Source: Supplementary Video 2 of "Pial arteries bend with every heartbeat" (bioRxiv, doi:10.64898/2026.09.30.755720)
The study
The authors image the cortical surface of awake, head-fixed wild-type C57BL/6JRj mice (12 months old) through a chronic cranial window and measure how arteries and veins move with each heartbeat.

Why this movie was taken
It makes very small motions visible. Vessels are bright because the blood carries FITC-dextran (70 kDa); wide-field one-photon fluorescence, about 100 frames per second for 310 s. Thousands of beats were folded into one averaged cycle of 25 phase bins. Movement of the whole field was removed and the glow around vessels subtracted. Left (ORIGINAL): averaged beat. Right (MAGNIFIED): same beat after phase-based motion magnification, applied only in a narrow ring around segmented vessels, so displacements there are exaggerated. Bottom strip: the beat, with cardiac phase in %. One 87.4 ms beat is shown in 1.00 s (11x slowed) and looped 10 times. Arteries and veins are not labelled. Scale bar 200 µm. Video 3 is the scrambled-timing control.

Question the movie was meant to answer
How do the vessels on the cortical surface move over one heartbeat, and do all vessels move alike?

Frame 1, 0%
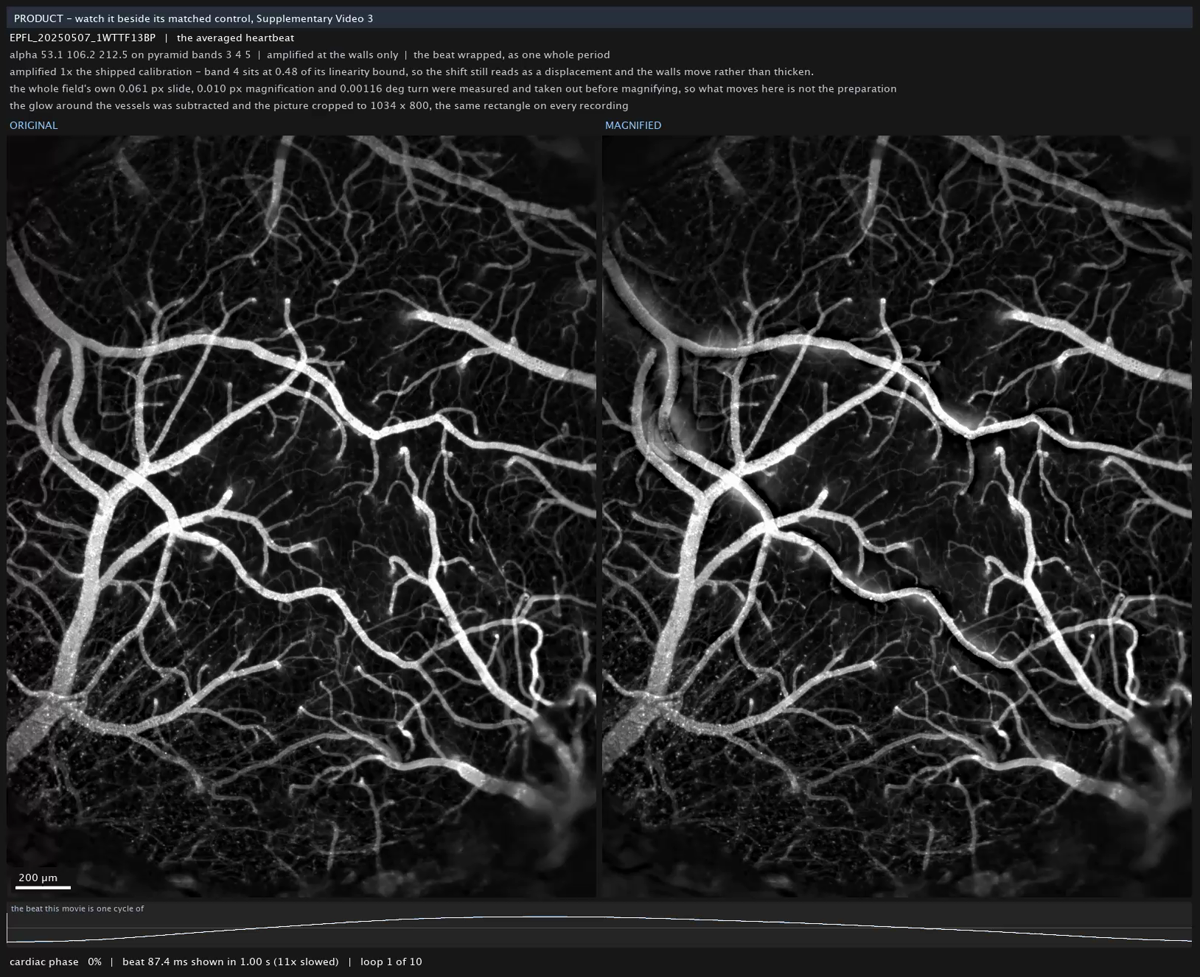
The pial network on the cortical surface is being pushed by the pulse once every 87.4 ms, about 690 beats per minute, as expected in an awake mouse. Dextran fills the plasma, so the image shows the blood column, with the wall inferred at its edge. Pial arteries have muscular, elastic walls, carry the pressure pulse and feed penetrating arterioles; thin-walled, low-pressure veins collect blood into wide trunks. Each pulse can widen an artery, but it can also push it sideways, especially at bends, against the surrounding CSF and tissue. The experiment asks which motion dominates and whether veins share it.

The folded cycle starts at the trough of the beat trace, probably near end-diastole. In the original panel no motion can be judged from one frame. In the magnified panel, the long, winding vessels crossing the field already sit off their average position: they have a dark band along one flank and brightness along the other, and the side switches between bends. That asymmetry suggests sideways displacement more than symmetric widening. The broad converging trunk and the branched vessel on the opposite side look nearly unchanged. From their form, I would guess the displaced vessels are arteries and the quiet trees veins, but only the cycle can test this.

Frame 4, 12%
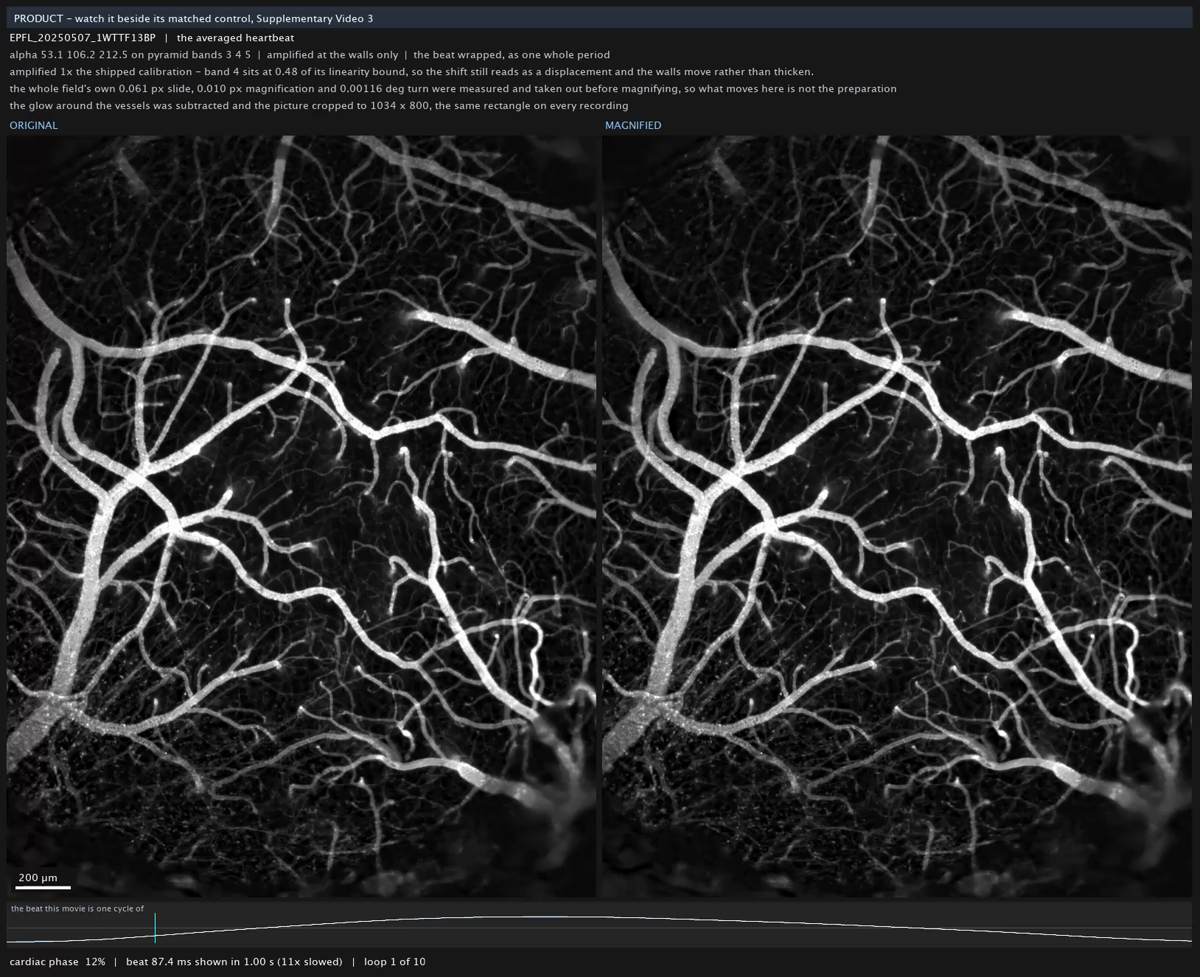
As arterial pressure begins to rise, the winding vessels swing back through their average position within about 10 ms. In the magnified panel their one-sided dark and bright flanks are still strong at 4%, weaker by 8% and almost gone at 12%, leaving only a faint edge at the bend beside the paired vessels. A near match to the original here means the vessels are crossing the midpoint of their swing, not that they have stopped.

Bends across the roughly 2 mm field return nearly together. A pressure wave travelling at metres per second, as known for arteries, would cross that distance within one 3.5 ms bin. Probably the rising pressure lengthens and loads the curved, tethered walls, shifting each bend sideways. The blood columns show no clear widening, though a small dilation could be hidden. The broad converging trunk stays still throughout, which fits the guess that it is a vein but does not prove it. The test is whether the flanks now reverse sides.

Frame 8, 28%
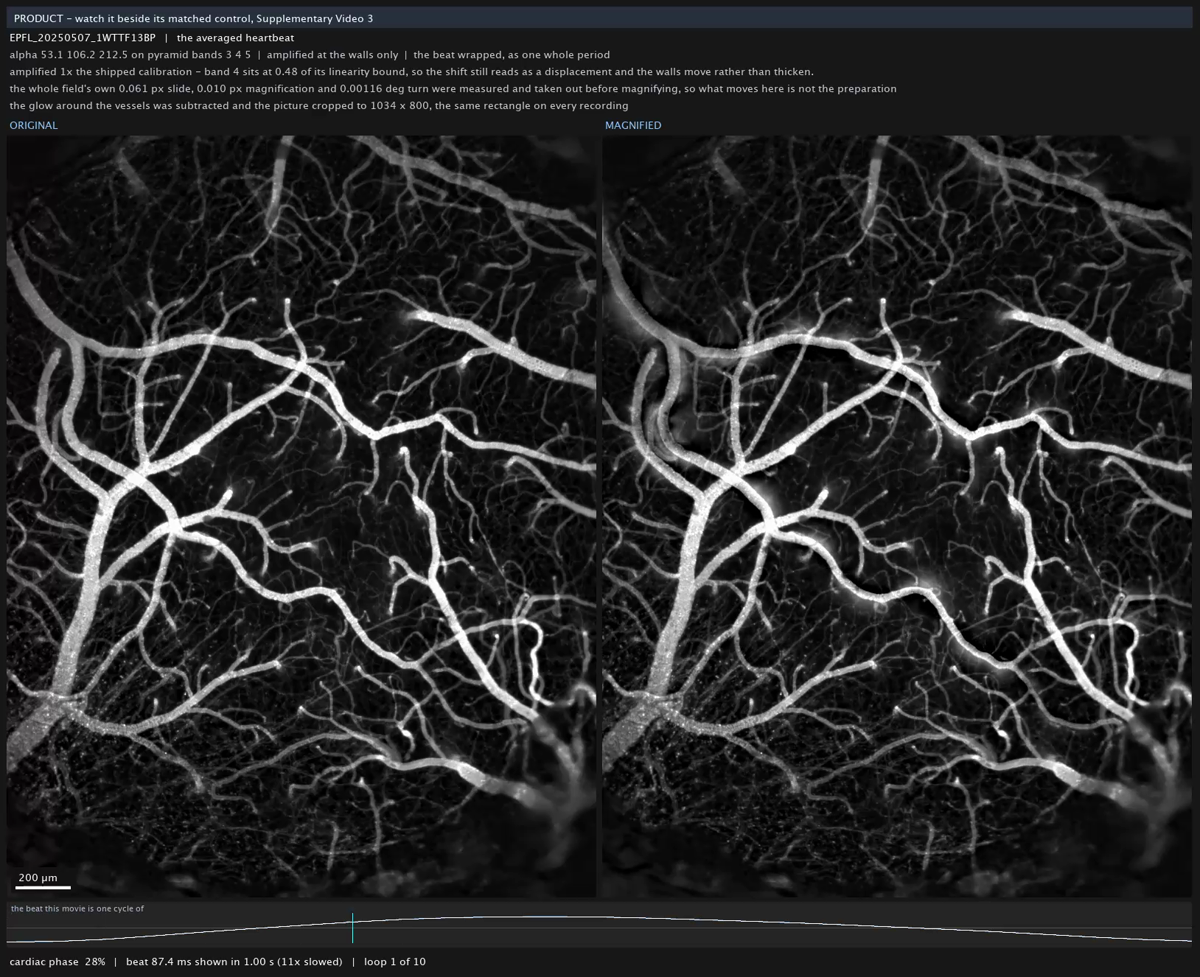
The winding vessels carry on past their average position and bow outward as the beat trace climbs, which supports the earlier reading that the near-still moment at 12% was a midpoint crossing. In the magnified panel their flanks are faint at 16%, clear by 20% and change little from 24% to 28%, so the swing is slowing while the trace is still short of its peak.

At most bends along the two long vessels, the outer flank brightens and the inner flank darkens, and the sides alternate with the curvature. Paired flanks of this kind fit sideways displacement; simple widening should push both edges outward. Probably rising pressure lengthens the elastic walls between tethered branch points, so the extra length goes into deeper bends. Pulsatile tissue or CSF forces could contribute, although a uniform push would not naturally alternate. The bend beside the paired vessels is less clear.

The broad converging trunk stays quiet, as venous damping would predict, but its identity remains a guess.

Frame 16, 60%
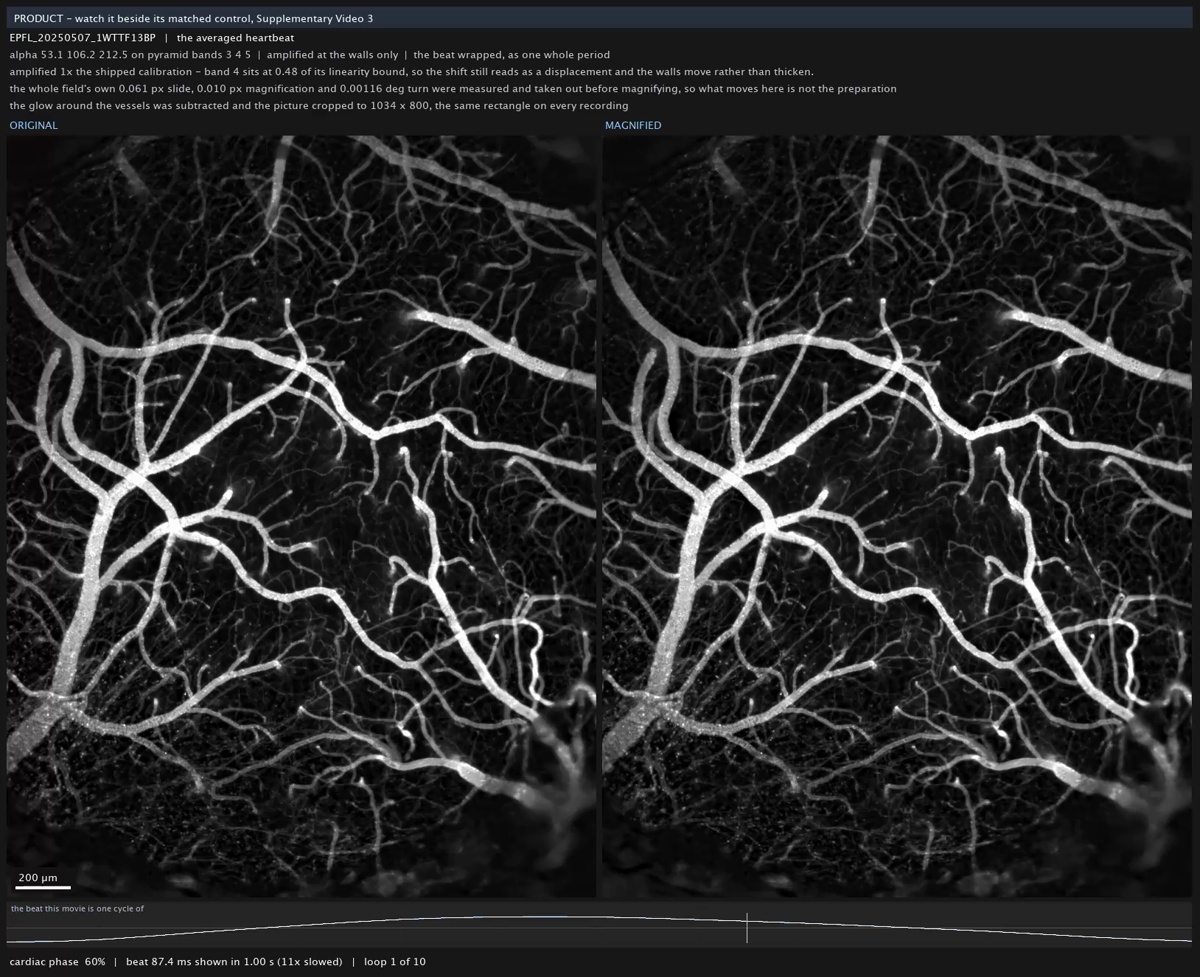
The winding vessels now recoil, and more slowly than they bowed out. Their displacement holds near its maximum at 28-32%, eases by 40-48%, leaves faint flanks at 56% and is almost gone at 60%. The outward swing from midpoint to extreme took about 14 ms, while the return takes roughly 25 ms. This fast rise and slow fall resembles an arterial pressure pulse, in which ejection loads the walls quickly and blood runs off gradually into the microcirculation. Smooth muscle is too slow to drive such motion, so stored stretch in elastin and collagen, with the surrounding tissue, probably pulls the bends back.

The bends turn back before the beat trace peaks near 45%, and reach midpoint while it is still high. The trace therefore may not mark local pressure, which weakens my earlier placing of end-diastole at its trough.

Paired flanks fade together without clear widening, and the broad converging trunk remains quiet. If the recoil continues, the flanks should reverse sides next.

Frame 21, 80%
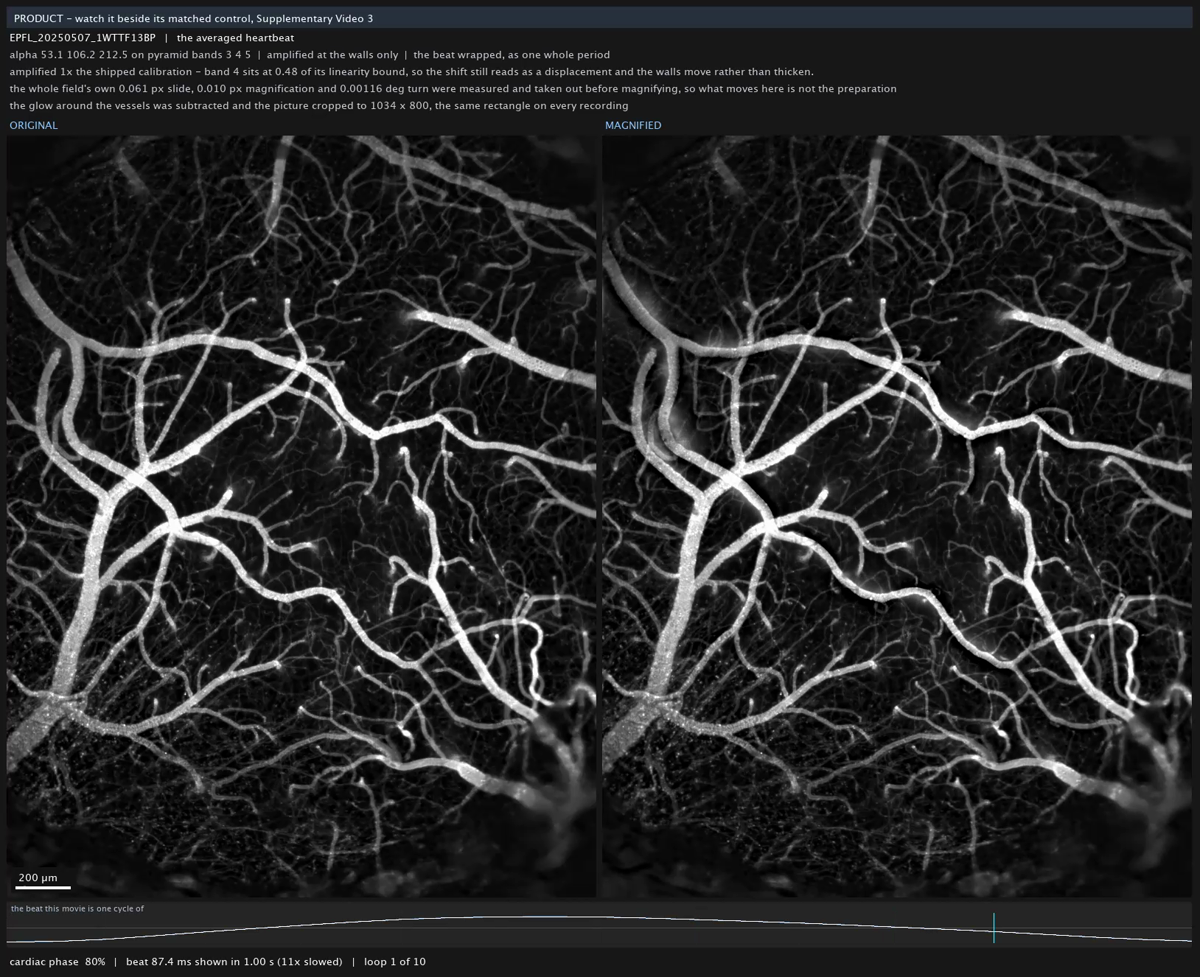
The winding vessels recoil past their average position, and their bends become shallower as diastolic runoff probably continues to unload the wall. In the magnified panel their flanks are nearly absent at 60-64%, faint at 68-72%, clear by 76% and strongest at 80%. The outer flank is now mostly dark and the inner one bright, most clearly along the two long vessels, the reverse of 28%. Some reversal is expected, because motion is measured against the cycle average. More telling is that the same bends mirror their earlier pattern, as expected if elastic segments shorten between tethered points. Simple narrowing should draw both edges inward, and no clear narrowing of the blood column shows, though a small one could be hidden.

The bend beside the paired vessels now moves distinctly too, while the broad converging trunk and the branched vessel opposite remain quiet. Neighbouring vessels thus differ strongly, which argues against one uniform tissue push and fits an artery-vein difference, still inferred from shape.

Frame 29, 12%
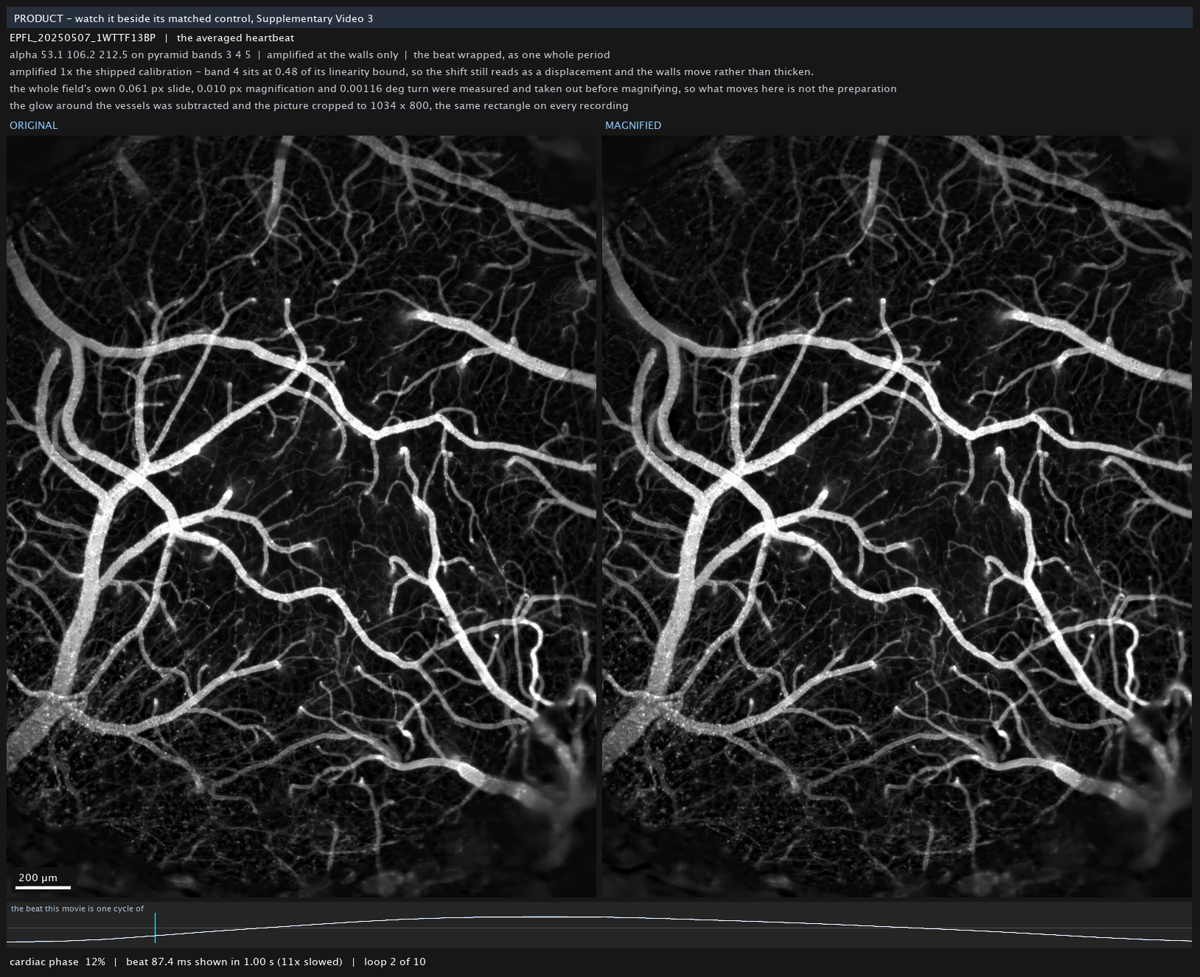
The winding vessels finish their recoil, then the next pulse reverses them. In the magnified panel their reversed flanks strengthen through 84%, peak near 92-96%, ease by 0%, fade by 8% and nearly vanish at 12%, apart from a faint edge at the upstream bend. From one extreme to the other, bowing out takes roughly 30 ms and recoil about twice as long, as expected if ejection loads elastic walls faster than runoff unloads them. The match to the first 12% frame is no new evidence, because the same averaged beat is replayed.

The two long vessels branch from one parent, and one crosses a wide tributary just before it joins the broad converging trunk. At that crossing its flanks are vivid near 96%, while the tributary and trunk stay quiet. Motion therefore follows the vessel tree more than its location, which strengthens the artery-vein guess. No matched widening or narrowing shows. The bend beside the paired vessels blurs into ghost bands from magnification, so its true excursion cannot be judged there.

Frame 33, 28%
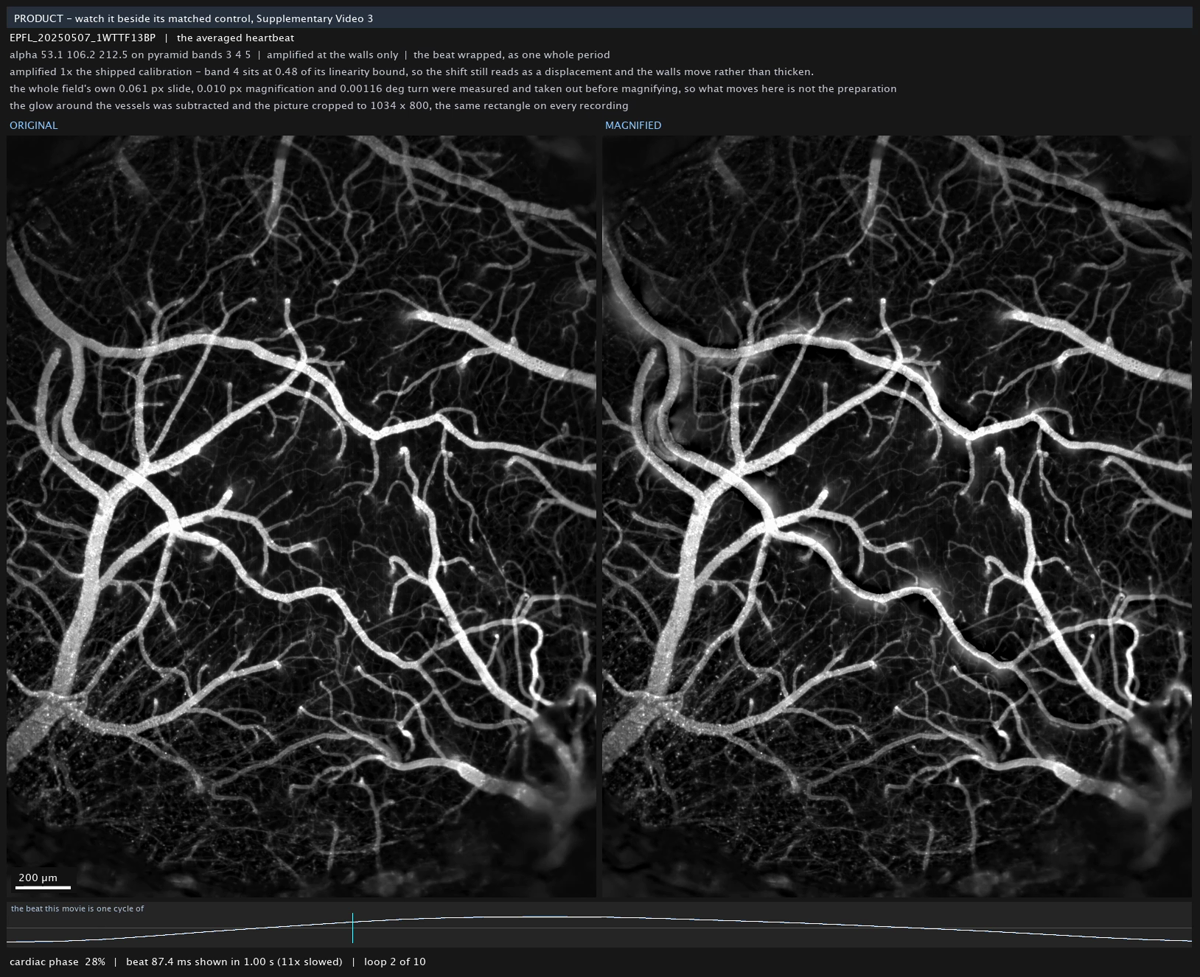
The winding vessels bow outward again as the pulse loads them: their flanks are faint at 16%, clear by 20% and nearly steady at 24-28%. This is the same averaged beat replayed, so it cannot show that the motion repeats from beat to beat; the scrambled-timing control bears on whether it is tied to the heartbeat.

The broad parent of the two long vessels also shifts toward the outside of its curve, brightening there and darkening on the inner side. Motion therefore starts upstream of the fork, as expected for a pressure-carrying arterial tree. The straight tributary joining the converging trunk stays quiet even where one long vessel crosses it, so close neighbours still move independently.

The original panel shows no shift by eye. The faint changes along its vessel edges still give the true excursion: roughly 0.5-1.5 µm from inward to outward extreme at most bends, and nearer 2-3 µm at the bend beside the paired vessels. That is small enough for slight wall lengthening between tethered points to produce. Such bowing could still stir the surrounding CSF, but no fluid is labelled here.

